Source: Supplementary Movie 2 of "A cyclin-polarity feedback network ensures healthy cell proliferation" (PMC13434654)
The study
The authors mutate the sites through which Bem1 (a scaffold) and Cdc24 (an activator of the GTPase Cdc42) bind anionic lipids of the plasma membrane, and examine cell polarity and cell cycle progression in living Saccharomyces cerevisiae.

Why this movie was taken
It shows the bem1lip cdc24lip double mutant; Supplementary Movie 1 is the matching wild-type control. Green is Sec3-GFP, an exocyst subunit whose localization depends on Cdc42 activity, used as a polarity marker. Grey is the transmitted-light (DIC) image. Single panel, spinning-disk microscopy, maximum-intensity projection of a z-stack. The printed clock is hours:minutes, from 00:00 to 03:30 over 71 frames, so about 3 min apart. In the matching figure, time zero is cell separation at the end of the previous cycle. Scale bar 5 µm. Any arrows were added by the authors. Neighbouring cells are partly in view.

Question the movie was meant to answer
Where is Sec3-GFP in the mutant cell over time, how does its distribution change, and how does this relate to changes in cell shape?

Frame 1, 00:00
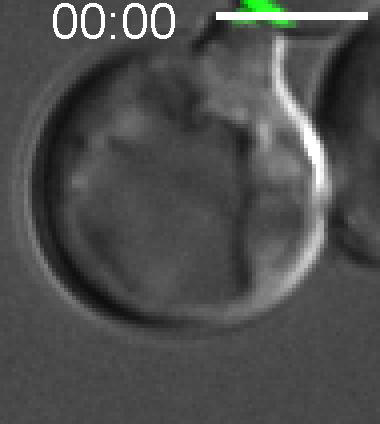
The cell at the centre is a budding yeast that must choose one spot on its cortex to grow its next bud. Normally, Cdc24 loads Cdc42 with GTP, and the scaffold Bem1 holds Cdc24 close to active Cdc42, so activation feeds on itself until one patch wins. That patch directs actin cables and the exocyst, including Sec3, so that secretory vesicles fuse there and the bud emerges. Here both Bem1 and Cdc24 have lost their anionic-lipid binding sites. The movie therefore asks whether protein-protein contacts alone can build a patch, hold it in place and turn it into a bud, with Sec3-GFP as the readout.

At time zero the cell is finishing its previous cycle. Sec3-GFP is concentrated where the cell narrows toward its partner, which fits the bud neck, where the exocyst is known to deliver membrane and septum material during cytokinesis. The rest of the cortex shows no Sec3 patch, so no new bud site is evident yet. The rounded body is almost 10 µm across, large for yeast, and a big smooth compartment, probably the vacuole, fills much of it. Such size could reflect growth during earlier delayed budding, but this frame cannot show that history.

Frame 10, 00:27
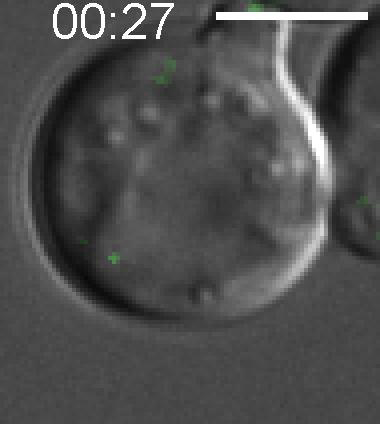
The cell has dismantled its cytokinetic Sec3 site and entered an unbudded phase without a strong new polarity site. The neck signal falls sharply within about 6 minutes, flickers, and is nearly gone by 00:12, as expected once septum delivery ends and the exocyst is released.

Sec3 then appears only as faint specks that mostly change place between frames. Because this is a projection, specks over the cell body could lie on the upper or lower cortex, or be vesicles or noise. The exception is a weak cluster a few micrometres from the old neck, present at 00:21, 00:24 and 00:27. It may be a first attempt at a Cdc42 patch near the previous division site, where haploid landmarks usually direct budding, but it is too dim to call established, and a dark compartment beneath it leaves internal signal possible.

The cortex stays round with no bulge, so no bud has begun. Inside, the large compartment loses its sharp border and granules spread around it, probably vacuole remodelling or movement.

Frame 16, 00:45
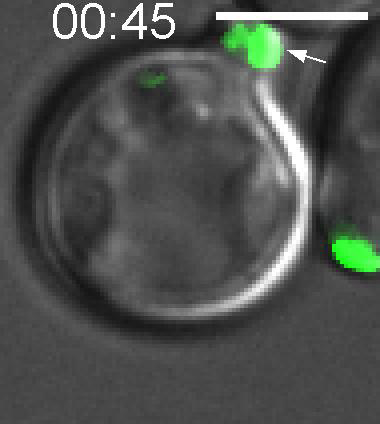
The cell has broken symmetry: without the lipid-binding sites on Bem1 and Cdc24, it still builds a strong Sec3 patch. A small spot appears at 00:33 on the narrowed shoulder beside the old division site (authors' arrow). It brightens sharply by 00:36, then enlarges to over 1 µm. Such switch-like growth fits Cdc42 feedback, with Cdc24 probably recruited through the remaining protein contacts.

The shoulder site also seems to win a contest. A weak Sec3 cluster forms on the opposite flank, almost 9 µm away, at 00:30. It holds through 00:33 and 00:36 while the shoulder patch switches on, and is nearly gone by 00:39. In wild-type yeast several Cdc42 clusters likewise compete for one pool until a single one remains (PMC4728132), though this cluster was faint and could have been internal. A neighbour, probably also mutant, jumps from faint specks to a strong patch between 00:39 and 00:42.

Holding the patch in place may be harder. At 00:45 it gains a side lobe toward the old neck, which could mean spreading or wandering, or signal from the adjoining cell. No bud is clear yet; the outline changes at 00:45 mostly through refocusing.

The dim cluster inside the upper cortex stays near a dark internal compartment and never strengthens, so it now looks more like internal signal than a first polarity attempt.

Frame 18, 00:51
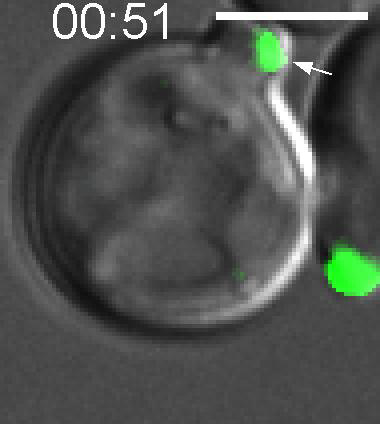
The cell draws its polarity site back into one compact Sec3 patch but has probably begun to lose it. The side lobe is gone as a separate spot by 00:48, when Sec3 forms one broad patch at its largest extent. By 00:51 the patch covers roughly 1 by 1.5 µm, still on the same shoulder, and its area and summed signal have fallen by over 40%. Tightening alone would concentrate the signal rather than remove it, so exocyst is probably leaving, though saturation could hide some brightening at the centre. The lobe could have merged or lost out as sites competed for Cdc42, Bem1 and Cdc24, and a brief contribution from the adjoining cell remains possible. The protein contacts left in this mutant have kept a patch in one place for about 15 minutes after it brightened, which weakens the idea of wandering but does not show that the patch is stable.

A small convex edge now lies just outside the patch, set off from the flank by a shallow notch. This may be the start of a bud, but focus is shifting and it needs to enlarge to be convincing.

The neighbour's Sec3 crescent thickens into a broad cap by 00:51, perhaps on an emerging bud cut off by the field; since it gains signal in the same frame, a general loss of focus does not explain the central patch's decline. The dim internal cluster has faded to a speck, further evidence against a rival polarity site.

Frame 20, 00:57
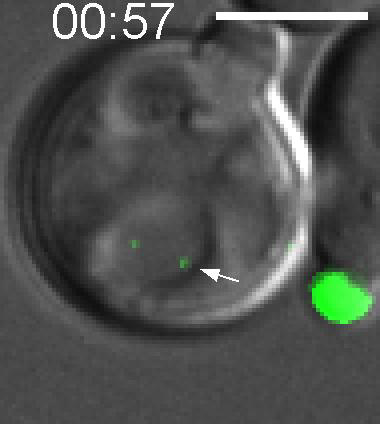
The cell loses its polarity site before a convincing bud has formed. The Sec3 patch on the shoulder, already shrinking at 00:51, collapses to a faint remnant at 00:54 and is gone by 00:57. As that patch fades, a much smaller spot (authors' arrow) appears about 7 µm away over the cell body, probably on the upper or lower cortex. It stays nearly in place but is dimmer at 00:57, with another speck nearby, so it is at best a nascent site.

Protein contacts therefore built the patch but kept it for only about 20 minutes. Without lipid anchoring, Bem1 and Cdc24 probably leave the membrane too readily, so Cdc42 inactivation can overtake feedback. Wild-type clusters can also shrink or even vanish through negative feedback on Cdc24 (PMC4728132), so the mutation may exaggerate a normal process rather than create a new one. The convex shoulder edge remains without enlarging, weakening the bud interpretation.

The neighbour keeps its strong Sec3 cap, arguing against bleaching. That cap shifts about 1 µm, by bud growth or sliding along the cortex.

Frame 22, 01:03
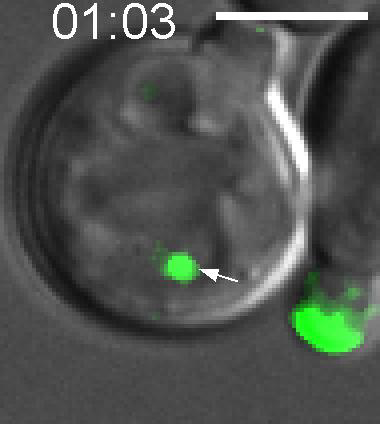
The cell polarizes a second time, at a new place. The speck at the arrowed position brightens into a small elongated cluster by 01:00 and a compact Sec3 patch about 1.1 µm across by 01:03, while the companion speck fails to grow and the shoulder stays empty. What I called at best a nascent site is therefore a real one. Its rapid growth resembles the first patch's, so positive feedback still works without lipid binding, and the weak point appears to be persistence. The first patch's collapse probably freed Bem1, Cdc24 and Cdc42 for this one, now far from the old division site that landmarks would normally favour.

The outline shows no bud, but a patch on the upper or lower cortex would push one along the viewing axis, where it is hard to see.

The neighbour's Sec3 becomes a crescent more than 1 µm farther out, with dim arms reaching back toward its body. This favours growth at a bud tip over sliding; if that cell is also mutant, some patches do succeed.

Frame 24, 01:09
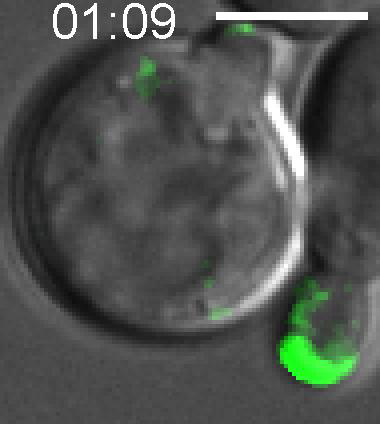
The cell loses its second polarity site even faster than the first. The compact Sec3 patch breaks into a smaller, ragged cluster by 01:06 and is gone by 01:09, leaving faint specks and a thin streak on the cortex about 2 µm away. The specks might mark a site drifting as it disperses, but they could equally be separate weak sites.

As that patch fades, Sec3 brightens about 6.5 µm away, near the opposite cortex, then dims by 01:09. This again suggests that a failing site releases a limited pool of polarity proteins for others, though none now dominates. The new spot lies close to the cluster I dismissed as internal signal, so that position may sometimes act as a weak cortical site after all. A streak also strengthens near the old neck, but it may belong to the adjoining cell.

The outline shows no bud. The neighbour's Sec3 crescent moves outward by another micrometre or so as its bud elongates, showing what a retained site achieves.

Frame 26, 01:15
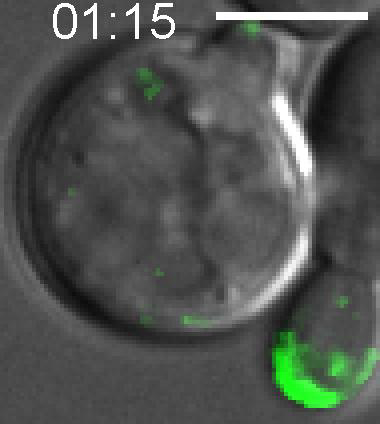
The cell is between polarity sites: six minutes after losing its second patch, it has several weak Sec3 foci but no winner. The cluster near the far cortex dims by 01:12 and stays ragged. The signal near the old neck spreads at 01:12, then shrinks to a spot, and may still belong to the adjoining cell. The cortical streak vanishes at 01:12, and another appears about 1 µm away at 01:15, which looks more like fresh, short-lived nucleation than one drifting patch.

Freed polarity proteins are therefore not enough for an immediate replacement. Probably a focus must gather enough Bem1, Cdc24 and active Cdc42 to outpace their loss, a threshold harder to cross when neither protein grips membrane lipids. The outline remains unbudded.

The neighbour's bud keeps enlarging. Its Sec3 crescent widens, with one flank stronger and separate spots over the bud, perhaps on its upper or lower surface. Its growth zone seems to be broadening or partly splitting, while remaining confined to the bud's outer half.

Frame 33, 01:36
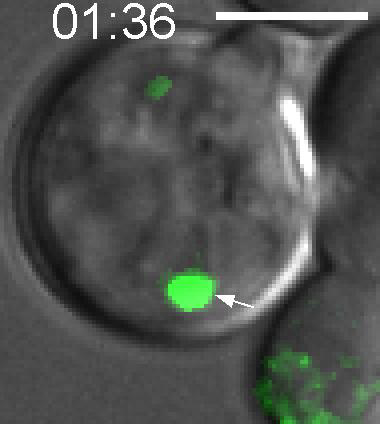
The cell polarizes a third time, after some 20 minutes without a dominant site. From 01:15 Sec3 makes only weak foci, including short streaks near the edge, most of which change place from frame to frame. The strongest of them, over the cell body, is present at 01:24 and larger and more intense at 01:27, yet is gone by 01:30. By then a different small focus lies nearly 2 µm away (authors' arrow). It swells sharply by 01:33 and spans about 1.7 by 1.4 µm by 01:36. The first focus may have lost out to the second or slid there. Either way, slow, failure-prone nucleation followed by rapid growth fits a feedback threshold that this mutant rarely crosses.

The patch has stayed put for 6 minutes, too short to call it stable. It lies inside the outline, probably on the upper or lower cortex, where a bud would be hidden; none is visible.

The dim spot near the far cortex persists beside this winner instead of fading, so my suggestion that it can act as a competing cortical site now looks weak.

The neighbour's bud widens as its Sec3 crescent breaks into dimmer, scattered patches, consistent with the known switch from tip to isotropic growth.

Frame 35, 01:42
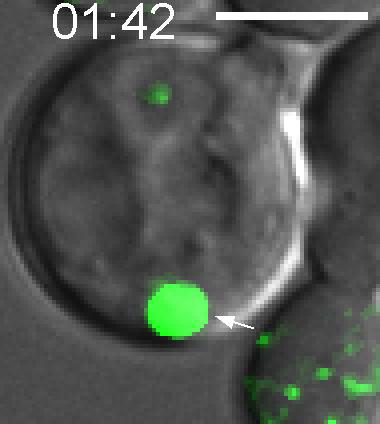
The cell is strengthening its third polarity site rather than losing it. The Sec3 patch grows from about 1.7 by 1.4 µm to a nearly round disc about 2 µm across, almost doubling its projected area, mostly by 01:39. Counted from its first speck it has now matched the second patch's roughly 12 minutes, but not yet the first's 18. It is already larger than either became, about 3.6 µm² in projection against 2.4 and 1.2, although the first was seen nearer edge-on. The display is saturated, so area is a safer guide than brightness.

The patch also shifts by over half a micrometre toward the cell edge, mainly after 01:39, further than the cell's own slight drift explains. It could be sliding along the cortex, as weak membrane anchoring might allow. Equally, the exocyst may be filling a small bud that tilts outward from the upper or lower surface. The outline still shows no clear protrusion.

The dim spot persists and now sits within a rounded internal compartment, again favouring internal signal. The neighbour's Sec3 disperses further into separate spots, consistent with the bud's loss of tip-focused growth.

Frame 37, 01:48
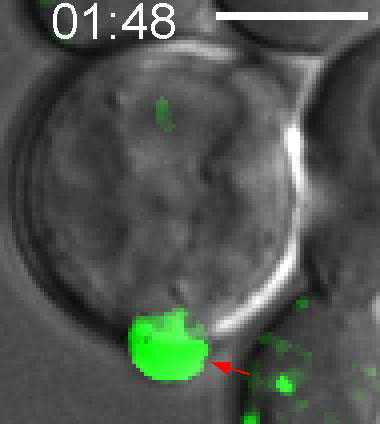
The cell finally turns a polarity site into a bud. Between 01:42 and 01:48 the outer edge of the Sec3 patch advances by more than 1 µm, only part of it cell drift. It reaches the outline by 01:45 and projects clearly beyond it by 01:48, breaking the smooth curve of the cortex (now a red arrow, which the authors use to mark emergence).

Sec3 also changes from a disc to a cap about 2.6 µm wide, solid at its outer face and ragged toward the mother. This fits exocyst lining the surface of a growing bud, so the shift seen by 01:42 was probably early bud growth rather than sliding.

The third site is about 18 minutes old, similar to the first when that one collapsed. Persistence alone therefore may not explain success; its larger size, or rising G1 cyclin-Cdk activity, might have helped, though neither cause is tested here. In optogenetic experiments, Cdc42 sites made before Cdk1 activation are only metastable, whereas later ones are stable and bud (PMC5536948). Budding comes about 1 h 45 min after separation, against about 30 minutes for the wild-type control cell in the companion movie. The failed sites and the gaps between them fill most of that difference, and probably cause much of it.

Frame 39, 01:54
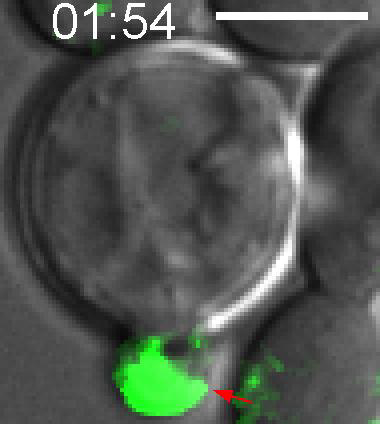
The cell is now driving sustained bud growth from its third polarity site, and the exocyst travels with the growing tip. The outer face of the Sec3 cap advances about 0.6 µm in each 3-minute step, roughly 1.2 µm in all, while the mother stays almost still, so this is growth rather than drift. The cap widens from about 2.6 to 3 µm by 01:51 and then holds, so most of the later growth is outward. Its rear edge also moves away from the mother, leaving a Sec3-poor zone near the bud base by 01:54.

This fits vesicle delivery focused at the tip, with exocyst released or carried forward from older membrane. The rearward tongue of Sec3 changes side between frames, probably uneven, fast-exchanging exocyst on the bud surface. A tiny spot at the base could be neck signal, but it is seen only once.

The third site is now about 24 minutes old and has outlasted the first. Without lipid binding, protein contacts probably suffice to sustain polarity here, perhaps helped by the bud itself confining the polarity proteins.

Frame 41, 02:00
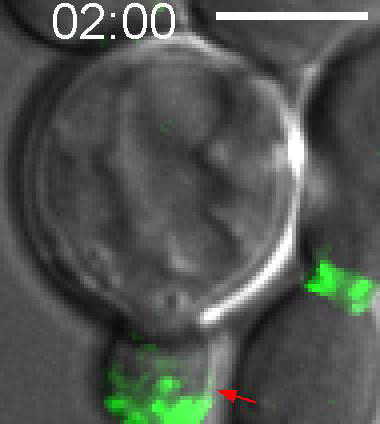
The bud holds on to polarity as a compartment but loses its single focus. By 01:57 the solid Sec3 cap splits into a tip patch, a large patch farther back and a weaker flank patch. By 02:00 the rear patch has shrunk to a small spot, leaving scattered foci and a strong, off-centre patch nearer the tip. The bud widens to about 3.5 µm, and its tip leaves the field.

The mother gains no new patch, so the bud probably confines the polarity proteins. My claim that protein contacts sustain polarity therefore needs narrowing: the focus within the bud is unstable. Only 12 minutes after visible emergence, this seems early for the isotropic switch and more like competing or wandering Cdc42 sites, though patches on the upper or lower surface are superimposed.

In the neighbour, strong Sec3 appears at the bud neck between 01:57 and 02:00 as two spots about 1.3 µm apart, like a ring seen edge-on, while its bud specks nearly vanish. This fits exocyst redirection for cytokinesis, over an hour after that cell polarized.

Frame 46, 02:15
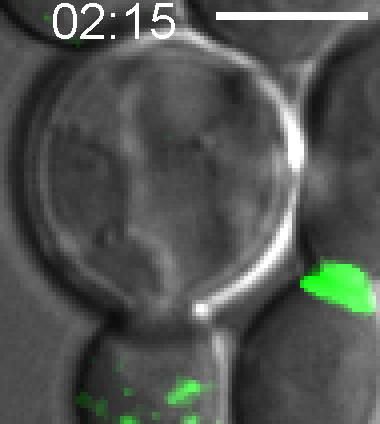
The bud keeps enlarging without a lasting visible Sec3 focus. It widens from about 3.6 to nearly 5 µm while its neck stays narrow, so vesicles are still being delivered, now across much of the bud surface. Sec3 spreads into several patches, one close to the bud base, at 02:03. It gathers into a broad central patch by 02:06, falls to faint specks at 02:09, then flares at 02:12 and is smaller and elsewhere by 02:15. I discounted the isotropic switch at 02:00; sideways growth now makes it more plausible, though recurring patches suggest Cdc42 foci also keep forming and failing. A tip patch beyond the field cannot be excluded.

The mother still forms no rival site. A rounded internal compartment extends toward the neck, possibly the vacuole or nucleus positioning for inheritance.

In the neighbour, the two neck spots fill into a solid bar by 02:03, fitting membrane delivery across the closing neck. By 02:15 the bar bulges to one side, perhaps as Sec3 spreads onto one cell's new end.

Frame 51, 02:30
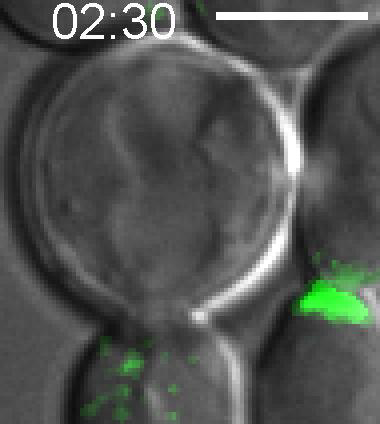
The bud has moved from focused to distributed growth: it widens from about 5 to 6 µm while Sec3 forms no lasting focus in the visible part. After the patches at 02:15, only faint specks remain at 02:18. One patch flares on a flank at 02:21 and is gone by 02:24, and small foci then appear elsewhere, ending as dim, scattered spots. Steady widening with such brief foci strengthens the isotropic-growth reading. Even so, the flare suggests Cdc42 feedback still fires occasionally.

No Sec3 gathers at this bud's neck, so the cell shows no sign of cytokinesis about 42 minutes after emergence. In the mother, the rounded compartment tapers into the neck by 02:21, then its tip is less distinct. This could be vacuole or nucleus entering the bud, but DIC cannot identify it.

The neighbour keeps strong Sec3 at its division site for 30 minutes. From 02:24 the bulge thins into a flatter bar, leaving a dim haze on one cell's side, perhaps as exocyst disperses there while the other cell retains it.

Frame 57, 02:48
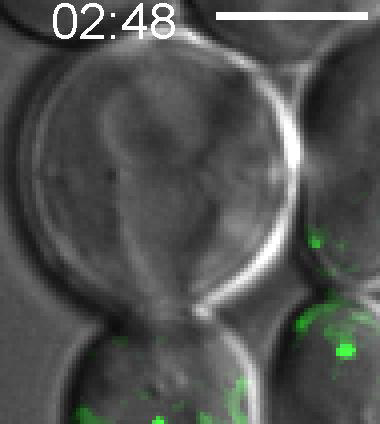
The neighbour finishes its cytokinetic delivery phase and releases the exocyst from its division site, while the central cell is still growing its bud. The neighbour's Sec3 bar stays solid until 02:36, dims at 02:39, and by 02:42 is a thin, broken line, about 40 minutes after it appeared. The partners' ends look rounder and more distinct, consistent with separation under way. The remaining Sec3 forms an arc inside one partner's end, supporting the earlier idea that one cell retains more. A bright spot about 1 µm inside that arc at 02:48 could be a new polarity site, but it has been seen only once.

The central cell's bud widens slightly, to just over 6 µm, and Sec3 keeps changing place: a patch near the bud base at 02:42 is gone by 02:45, and flank patches appear by 02:48. No Sec3 marks its neck an hour after emergence, so cytokinesis is not evident. The mother's tapered compartment now reaches the neck with a clear border, strengthening the case for organelle inheritance, probably of vacuole or nucleus.

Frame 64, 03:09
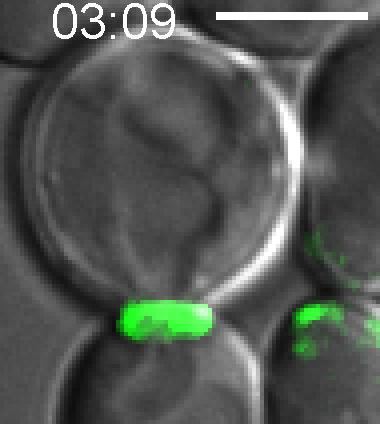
The central cell switches its exocyst from bud growth to cytokinesis. Sec3 in the bud dwindles from several foci at 02:51 to almost nothing visible by 03:03, with the neck still empty. By 03:06 Sec3 spans the neck, brighter at its edges like a ring seen side-on, and by 03:09 it is a solid bar about 3 µm wide. So sudden a start, about 78 minutes after emergence, fits mitotic exit redirecting vesicles to build membrane and septum.

The neck appears to succeed at the first attempt, unlike the earlier cortical sites. The septin and actomyosin machinery probably marks this site already, so Sec3 there may depend less on Cdc42 feedback and lipid-bound Bem1 and Cdc24.

A rounded compartment now lies in the bud opposite the mother's tapered one, supporting organelle inheritance.

In the neighbour, the spot seen at 02:48 vanishes by 02:51, so it was not a lasting site. Its Sec3 arc breaks into patches by 03:03, and one strengthens beside the division site by 03:06, possibly a new polarity site.

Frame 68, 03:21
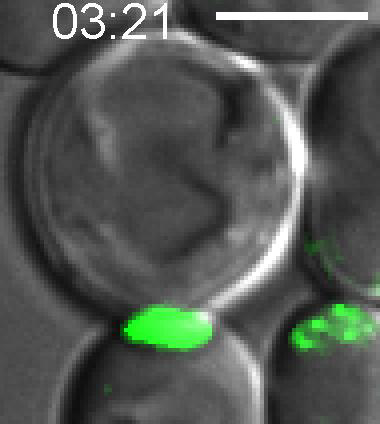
The central cell holds its exocyst at the division site and probably advances cytokinesis. The gap in the Sec3 bar fills by 03:12, leaving a lens about 3 µm across that stays dense through 03:21. This fits continued membrane and septum delivery across the neck, although ring closure cannot be seen directly. The display is saturated, and the two cells have not visibly separated.

The mother's tapered compartment withdraws from the neck by 03:12 and ends in a rounded border that is well clear of it by 03:21. The organelle has probably finished dividing between the cells, or has simply moved back.

The neighbour's possible new polarity site proves real. Its Sec3 fragments coalesce beside the old division site by 03:12 and strengthen by 03:15, while signal farther along that end disappears, as competition predicts. By 03:21, however, the patch has broken into foci over nearly 3 µm. If this cell is also mutant, it repeats the central cell's difficulty in holding a focus, though the signal has dispersed rather than vanished.

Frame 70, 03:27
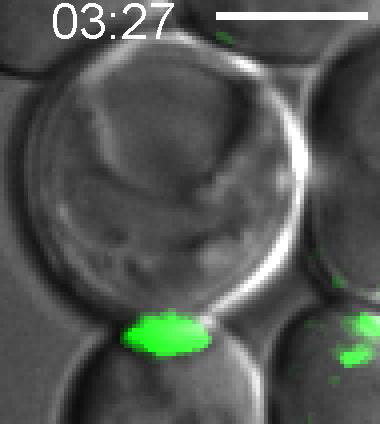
The central cell keeps delivering membrane to its division site, while its neighbour still struggles to hold one polarity focus. At the central neck, Sec3 remains a dense lens about 3 µm wide, now at least 21 minutes old. The neighbour's division signal lasted roughly 40 minutes, so the central cell is probably mid-septation, and the two cells remain joined.

In the neighbour, the scattered foci pull together into one bent, solid patch by 03:24, and those nearest the central cell vanish. By 03:27 the patch has split into two about 1 µm apart, and the signal as a whole lies farther along that cell's end. My 03:21 reading of simple dispersal was therefore too narrow: Cdc42 feedback seems able to regather the site but not to pin it, as weak membrane anchoring would predict.

The mother's two-lobed compartment gains a dividing border at 03:24, then leaves one rounded body with granules toward the neck. This favours vacuole remodelling, though a focus change could contribute.

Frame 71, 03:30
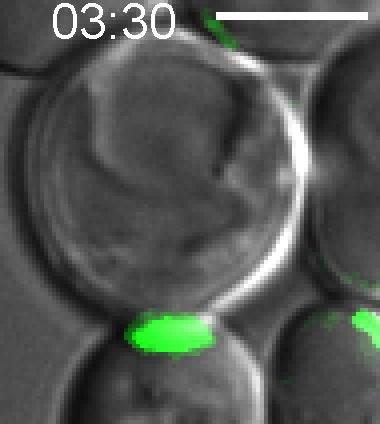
The neighbour resolves its split polarity site back to one visible patch, while the central cell ends the movie still in cytokinesis. Of the neighbour's two Sec3 patches, the one deeper inside its outline is gone by 03:30. The one at its end becomes a single elongated band that runs out of the field. This fits competition for a shared Cdc42, Bem1 and Cdc24 pool, although merging cannot be excluded at 3-minute spacing, and one frame cannot show that the winner will last.

Another neighbour's faint cortical speck, where that cell abuts the mother, lengthens into a streak of about 1.5 µm. It may be a nascent site, but similar streaks have vanished before.

The central neck keeps its dense 3 µm Sec3 lens, now 24 minutes old, and the cells remain joined. This cell spent about 105 minutes reaching visible budding, then only about 78 reaching neck recruitment. Its most obvious difficulty was therefore turning short-lived polarity sites into a bud, although the later focus was unstable too.

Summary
Budding yeast grow a bud where Cdc42 activity builds up through feedback, with Bem1 and Cdc24 directing the exocyst, and so membrane delivery, to that spot. In this double mutant, the cell cleared Sec3 from its old division site by about 00:12, then polarized repeatedly. A first patch beside that site appeared at 00:33 as a weak rival on the opposite flank faded; it strengthened to 00:48, shrank by 00:51 and collapsed by 00:54. A second, about 7 µm away, peaked at 01:03 and was gone by 01:09. After some 20 minutes of fleeting foci, a third appeared by 01:30, enlarged, and produced an unmistakable bud by 01:48. Sec3 rode the growing tip as a cap until 01:54, then broke into shifting patches by 02:00 while the bud widened to about 6 µm. Sec3 moved to the neck at 03:06 and stayed through 03:30, with the cells still joined. Feedback therefore still builds patches without lipid binding; weak membrane retention probably makes them short-lived.

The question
For this cell, the movie answers clearly. Sec3 forms two sites that vanish without a convincing bud (00:33–00:54; 00:54–01:06, peak at 01:03), then a third that enlarges, spreads to the edge and protrudes as a bud (01:30–01:48). The cap advances with the bud until 01:54, disperses as the bud widens (02:00–02:30), and returns at the neck (03:06–03:30). In the wild-type companion movie, the budding mother goes from its neck signal to one adjacent patch without a gap, buds at about 00:30, keeps a coherent Sec3 cap until about 01:18, and recruits neck Sec3 at 01:54. The mutant's delay therefore lies before budding: emergence to neck takes about 78 minutes here and about 84 in wild type. Limits remain. These are single cells, and a neighbouring cell, probably also mutant, held its first visible patch through budding. The wild-type daughter also shows weak shifting foci for over an hour, so such foci alone are not a mutant trait; losing strong patches is. Projection may hide small bulges toward or away from the viewer, and the saturated display obscures intensity changes.

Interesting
First, success did not simply follow patch age. The first patch died about 20 minutes after appearing; the third, similarly old, budded, but had grown larger in projection. A critical amount of active Cdc42 might decide the outcome, or Cdk1: before its activation, Cdc42 sites are only metastable (PMC5536948). Confidence is low, from one cell. Image a Cdc42-GTP reporter with a Whi5 marker in many cells, and try earlier Cln2 expression.

Second, the focus broke up inside the bud only 9–12 minutes after emergence, against roughly 50 minutes in the wild-type cell. Lipid binding may also stabilize tip growth. Alternatively, a late bud may emerge when mitotic cyclin is already high and switch early to isotropic growth; the authors' caption to another movie reports Clb2 expression before bud emergence in this mutant. Confidence is moderate that the focus split early, low about why. Image Sec3 with Clb2, and delay the switch by reducing Clb-Cdk activity.

Third, neck recruitment succeeded at the first attempt and lasted at least 24 minutes. In wild-type yeast, Rho1, but not Cdc42, plays an important role in actin assembly and vesicle delivery at the neck, acting through formin and Sec3 (PMC3582507), so this step may bypass lipid-bound Bem1 and Cdc24. Confidence is moderate for robustness, low to moderate for mechanism. Measure neck Sec3 after acute Cdc42 or Rho1 inactivation in both strains.

